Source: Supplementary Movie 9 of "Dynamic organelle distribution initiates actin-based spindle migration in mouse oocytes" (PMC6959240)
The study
The authors ask how the first meiotic (MI) spindle, which assembles in the centre of the mouse oocyte, comes to move towards the cortex. They combine live imaging of oocytes injected with mRNAs for fluorescent proteins, a mathematical model and light-controlled protein recruitment.

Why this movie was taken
It is part of the basic description of organelles in unperturbed wild-type oocytes during the MI spindle migration stage. Two views of one oocyte are shown side by side. Left: endoplasmic reticulum (ER) in red (mKate2-Sec61β) with chromosomes in cyan (dye or tag not stated for this movie). Right: mitochondria in green (probably the mitochondrially targeted AcGFP described in the methods). The spindle has no label of its own here; in their analysis the authors used the ER marker to define the spindle region. Confocal time-lapse, 25 frames; the printed clock runs from 00:00 to 02:00, most likely hours:minutes, so about 5 min per frame. No scale bar is visible.

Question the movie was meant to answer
How are the ER and the mitochondria distributed relative to the spindle and chromosomes over this period, and does either distribution change?

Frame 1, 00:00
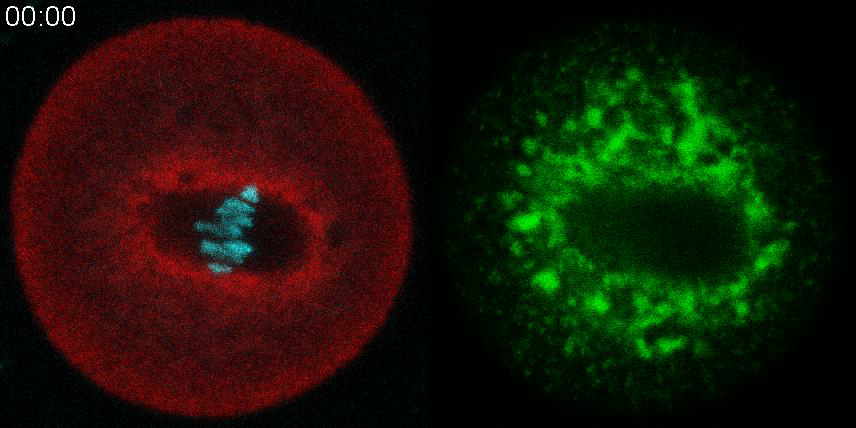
This mouse oocyte must divide very unequally in meiosis I, keeping nearly all its cytoplasm and discarding half of its chromosomes in a small polar body. Its spindle forms without centrioles near the cell centre, so it must travel to the cortex before anaphase. Earlier work shows this movement needs cytoplasmic F-actin nucleated by formin-2 and Spire, but how force reaches the spindle is less settled. Organelles packed around the spindle could transmit force, add drag or supply ATP and calcium, so the movie asks where they lie and whether they rearrange.

At the start, the oocyte appears to be in late prometaphase or early metaphase I: its condensed bivalents form a loose, still uneven plate across the middle of an elongated, organelle-poor region. That region is presumably the unlabelled spindle, whose microtubules exclude large membranes. It still lies near the cell centre, with no pole at the cortex. ER (Sec61β) is enriched in a shell around it and extends through the cytoplasm to the cell edge. Mitochondria are more concentrated around the spindle, in irregular clusters that are thicker along one long flank, and only small puncta reach the periphery. Both organelles have therefore already gathered around the spindle before any visible migration.

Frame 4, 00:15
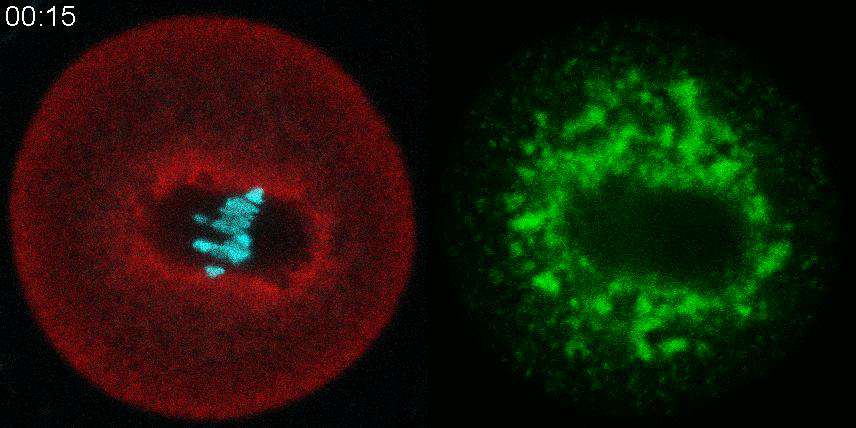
The spindle has not begun to migrate, and the oocyte spends these 15 minutes adjusting the spindle region and its chromosomes in place. The organelle-poor region keeps its position and long axis but lengthens by roughly 7–10%, chiefly by 00:10, with both ends still well short of the cortex. The spindle is probably still elongating, although the whole cell outline also widens very slightly, so a small focus change could contribute. Inside it, the bivalents remain a ragged plate. Several are drawn out along the spindle axis, and two now reach more distinctly toward one pole, while the plate's edges stay close to the ER shell. This fits bivalents under tension from microtubules that are still settling their attachments.

The Sec61β-marked ER shell persists, with only its small gaps and inner contour changing. Many mitochondrial clusters, including the curved one beyond one long flank, remain recognisable in nearly the same places. The cytoplasm is therefore not streaming strongly here, and the clusters are probably held by cytoskeleton or neighbouring membranes. Neither organelle shows a directional shift that might foretell which way the spindle will go.

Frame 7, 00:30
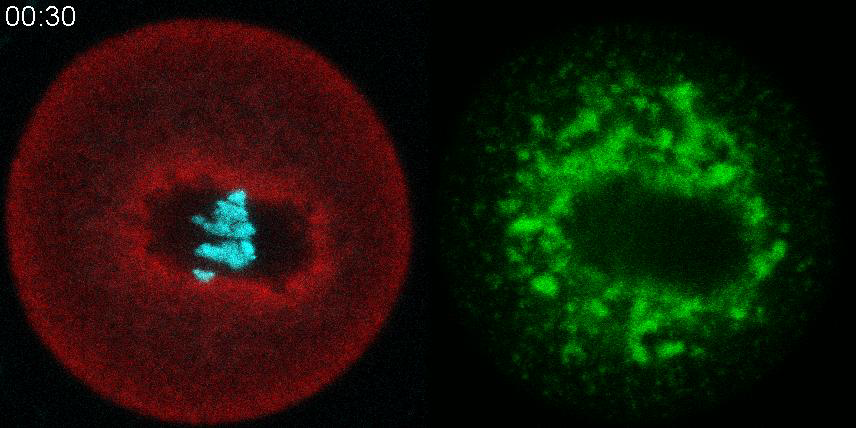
The spindle is still not migrating, and the visible activity remains inside it: its bivalents are lining up more squarely across the long axis. The bivalent at one edge of the plate, which had leaned toward one pole, moves back, mostly in the last five minutes, so the plate's face toward that pole is straighter. The ER-lined region does not turn with it, so this is probably microtubule forces repositioning chromosomes within the spindle rather than rotation of the whole structure. Alignment is incomplete: bivalents still extend toward the opposite pole, and a separate one beside the ER shell edges slightly that way. Nothing suggests anaphase.

Allowing for a slight drift of the whole oocyte, the organelle-poor region stays central. Sec61β-marked ER still encloses it, with only local remodelling of its inner edge, and the larger mitochondrial clusters keep their places. Chromosomes can therefore shift without any matching organelle flow, which suggests the two are mechanically separate on this timescale.

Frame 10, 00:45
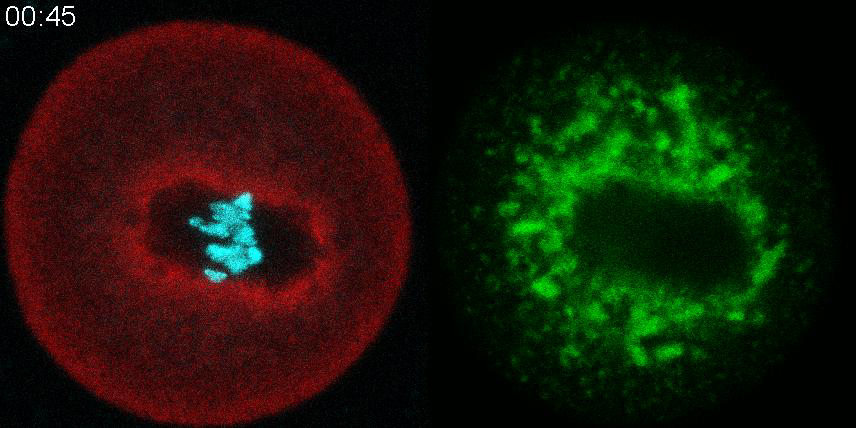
The spindle makes its first small shift toward the nearer cortex, while its bivalents keep moving individually along the axis. After 00:35 the ER-lined region and the chromosomes move together by about 1% of the oocyte's diameter, too little on its own to prove migration, and the region's long axis tilts by a few degrees. The isolated bivalent beside the ER shell, which had edged away from the plate, reverses and moves back toward it, mostly between 00:35 and 00:40. By 00:45 the neighbouring part of the plate bulges toward the opposite pole, so the straightening noted at 00:30 was temporary. Another bivalent remains drawn out the other way. These opposing movements suggest changing pulls and pushes from spindle microtubules on individual bivalents, probably with attachments still being corrected, though focus shifts could contribute.

The Sec61β-marked ER shell remodels its inner edge but still surrounds the spindle region. Mitochondria stay concentrated around it, and most large clusters keep their places despite small changes in shape. Neither organelle shows net transport toward one side.

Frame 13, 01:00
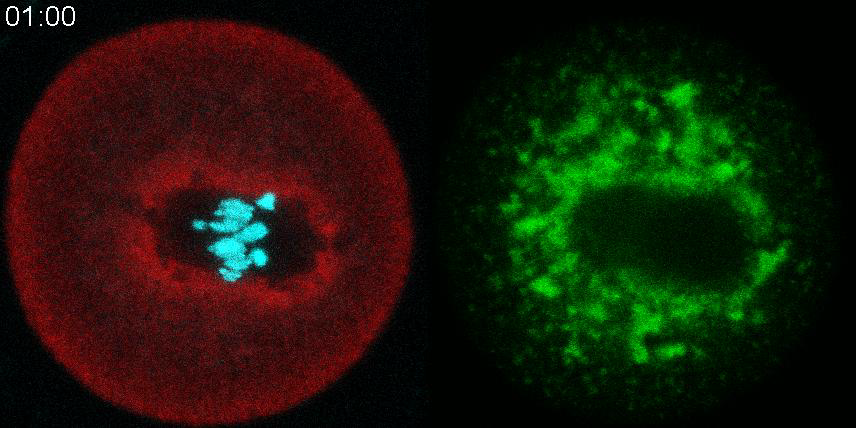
The spindle continues toward the nearer cortex while the oocyte is still loosening and re-sorting its bivalents. Chromosomes and ER-lined region advance together by about 1.5% of the oocyte's diameter, and the trailing boundary follows. This repeats the small shift before 00:45 in the same direction, so slow migration has probably begun. At one edge of the plate, the bivalent beside the ER shell detaches toward the leading pole, mostly between 00:50 and 00:55, and then stays displaced. At the opposite edge, the formerly isolated bivalent rejoins the plate over the same five minutes. By 01:00 gaps open within the plate and a rounded chromosome mass stands apart on its leading face. These uncoordinated movements do not look like anaphase, in which homologues would part together toward both poles. They probably reflect individual changes in microtubule attachment or force, though bivalents passing through the focal plane could exaggerate the gaps.

The Sec61β-marked ER shell becomes more notched along its inner edge, especially near the poles, perhaps as membranes remodel against microtubules. It encloses both poles with similar intensity, and the major mitochondrial clusters keep their places, so the advance starts without obvious organelle redistribution.

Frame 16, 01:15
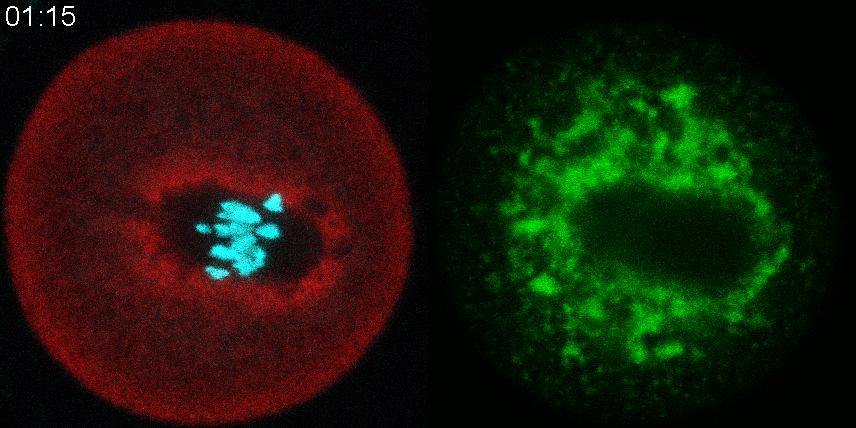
The spindle edges a little further toward the nearer cortex while its bivalents spread unevenly along the axis. Its leading boundary and the chromosomes advance by about 1% of the oocyte's diameter, toward a cortex this pole already lay closer to. The bivalent plate becomes slanted: the detached bivalent at one edge stays toward the leading pole, while the one at the opposite edge slides toward the trailing pole, mostly after 01:05. The ER-lined and mitochondria-free regions keep nearly the same long axis, so this slant comes from bivalents moving within the spindle, probably on its microtubules, rather than from the spindle turning as a unit.

Other bivalents also move individually: a mid-plate one rounds up and separates poleward by 01:10, while the previously separate rounded mass merges with the plate. This is still not anaphase.

Around the leading pole, mitochondria now lie in a thin band close against the spindle region, probably displaced or moulded by it. The Sec61β-marked ER still encloses the spindle, and distant mitochondrial clusters hold their places, so any rearrangement is local.

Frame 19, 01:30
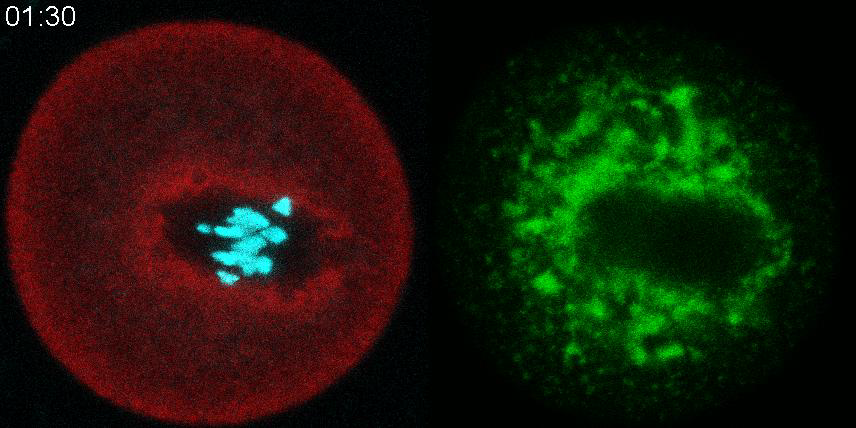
The spindle keeps advancing, with its chromosomes, toward the nearer cortex. Most of the bivalents shift that way by about 1–2% of the oocyte's diameter, largely after 01:20, and the ER-lined and mitochondria-free regions shift in the same direction. The slant of the plate seen at 01:15 increases somewhat, although the spindle region's own long axis does not turn.

Inside, the small bivalent nearest the trailing pole barely advances and so lags, while the mid-plate bivalent that had separated toward the leading pole closes back against the plate. Microtubules are therefore still adjusting bivalents individually, and homologues have not separated.

The organelle shell now becomes uneven from front to back. At the leading pole, the thin mitochondrial band breaks into smaller patches after 01:20, perhaps disrupted by local cytoskeletal forces or moving out of focus. The Sec61β-marked ER there also fades, while ER at the trailing pole holds its level and becomes the stronger of the two by 01:30. Distant mitochondrial clusters stay put, which argues against bulk cytoplasmic flow carrying the spindle.

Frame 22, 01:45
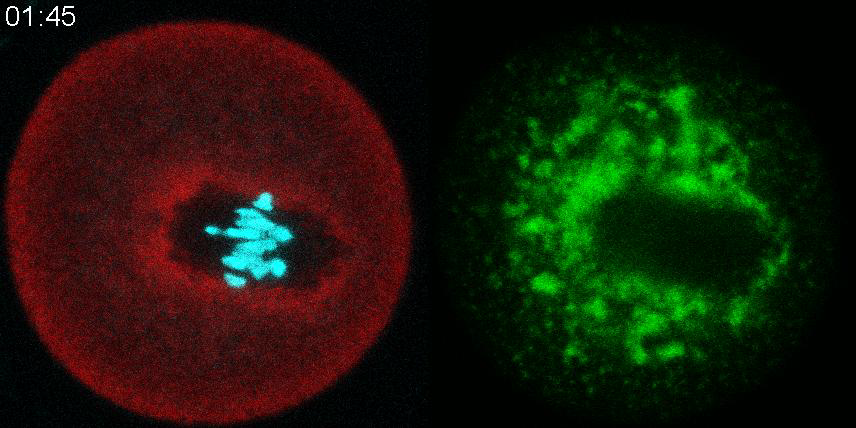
The spindle advances toward the nearer cortex again, in the same direction as before, so migration continues in steps. Most of the plate, the lagging small bivalent and the trailing ER boundary shift that way by about 2% of the oocyte's diameter, mainly before 01:35, while the cell outline stays put. They make little further net progress after that.

The bivalent beside the ER shell that had leaned toward the leading pole moves steadily the other way and closes on the plate. Spindle microtubules are therefore still aligning bivalents during the move, and the chromosomes remain in a plate, with no sign of anaphase.

The mitochondrial fringe at the leading pole becomes more continuous again, so its breakup at 01:30 was temporary. Mitochondria stay much thicker behind the trailing pole and keep close to it as it advances, occupying the space it leaves. Sec61β-marked ER still encloses the spindle but is now about a quarter stronger at the trailing pole than at the leading one. These asymmetries could help an actin-based push from behind, or simply reflect crowding near the cortex. Distant mitochondrial clusters barely move.

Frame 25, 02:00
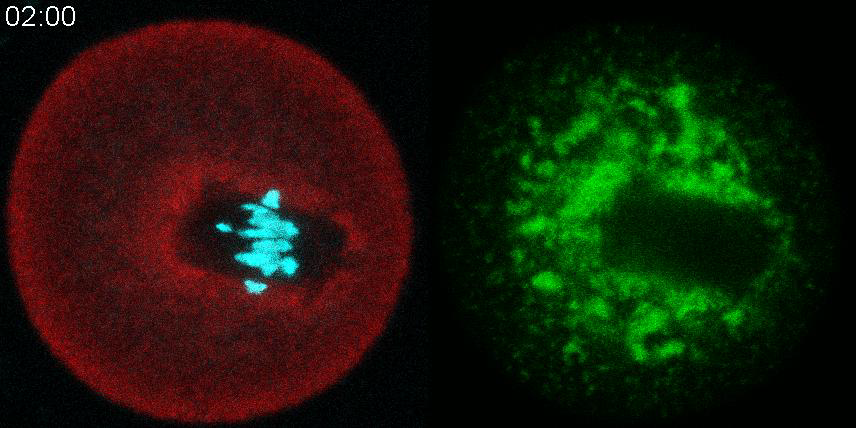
The spindle makes its clearest advance toward the nearer cortex yet. Allowing for slight whole-cell drift, the bivalents shift by about 3% of the oocyte's diameter, and the trailing ER boundary by about 2%, mainly before 01:55. Across successive intervals this supports slow, stepwise migration, still short of the cortex when the movie ends.

Spindle forces continue to act on individual bivalents: most form a straighter plate, the small one still lags toward the trailing pole, and one at the plate's edge separates sideways against the ER shell. Homologues have not parted.

At the leading pole the mitochondrial fringe thins to scattered puncta, while dense mitochondria follow close behind the trailing pole. Sec61β-marked ER still encloses the spindle and stays somewhat stronger behind it than ahead. Distant clusters stay put, so organelle change is local and front–back asymmetric. That asymmetry could bias actin-based force on the spindle, or result from its movement; with neither actin nor force visible, this movie cannot separate the two.

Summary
The mouse oocyte must bring its acentriolar meiosis I spindle to the cortex to shed a small polar body. Other work assigns this movement to cytoplasmic F-actin. Here, ER (Sec61β) and mitochondria already surround the presumed spindle at 00:00, when it lies slightly off-centre, by about 6% of the oocyte's diameter.

Until about 00:35 the spindle makes no net advance, while individual bivalents shift along its axis, probably through changing microtubule attachments. From about 00:40 it moves slowly and unevenly along its long axis toward the nearer cortex, with larger steps after 01:15. By 02:00 the bivalents have moved roughly 9% of the oocyte's diameter, about a third of it before 01:15. The plate slants for a time, but the spindle region turns by only a few degrees, early on. ER still encloses the spindle. Mitochondria become sparse at the leading pole and stay dense behind the trailing one, while distant clusters move little. The spindle does not reach the cortex, and homologues do not part, so the movie captures only the start of migration, before anaphase.

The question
Partly answered. Both organelles concentrate around the spindle throughout and are excluded from its interior. ER forms a shell continuous with ER reaching the cell edge; mitochondria form thicker, patchier clusters that thin toward the periphery.

Both distributions change, mostly locally. From 00:00 to 00:45 neither shows net transport. After 01:15 the mitochondrial fringe at the leading pole breaks up, partly re-forms and thins, ending at about half its starting density, while mitochondria stay dense behind; 00:00 against 02:00 shows this best. The ER shell moves with the spindle. It is slightly stronger ahead, or even, until about 01:15, then fades ahead, and from 01:30 is about 10–30% stronger behind, though focus may contribute. In this plane the spindle begins to move before clear ER asymmetry appears, but one oocyte cannot show whether a subtler asymmetry comes first or what causes migration.

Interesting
First, mitochondria occupy the space the trailing pole vacates: that zone's share of the mitochondrial signal roughly doubles, although distant clusters barely move and the zone just behind loses a little. The cytoplasm may rearrange only near the spindle, by actin-driven transport or passive refilling. I am fairly sure of the pattern, not the cause. Photoactivating mitochondria behind the spindle, in 3D, with and without formin-2, would separate these.

Second, a small bivalent stays toward the trailing pole for much of the movie, even as the spindle advances. Migration apparently need not wait for complete alignment; the lag could reflect faulty attachment. I am moderately sure, since its identity is uncertain across focal planes. Kinetochore and microtubule labels with 3D tracking would test it.

Third, the spindle moves along its long axis toward the cortex it was already nearer at 00:00. Earlier work describes the same straight path to the closest cortex from a slightly off-centre start (PMC8077531), so a small initial offset might set direction, but one cell could do this by chance. Measuring offset against direction in many oocytes, or displacing spindles by micromanipulation, would test it.

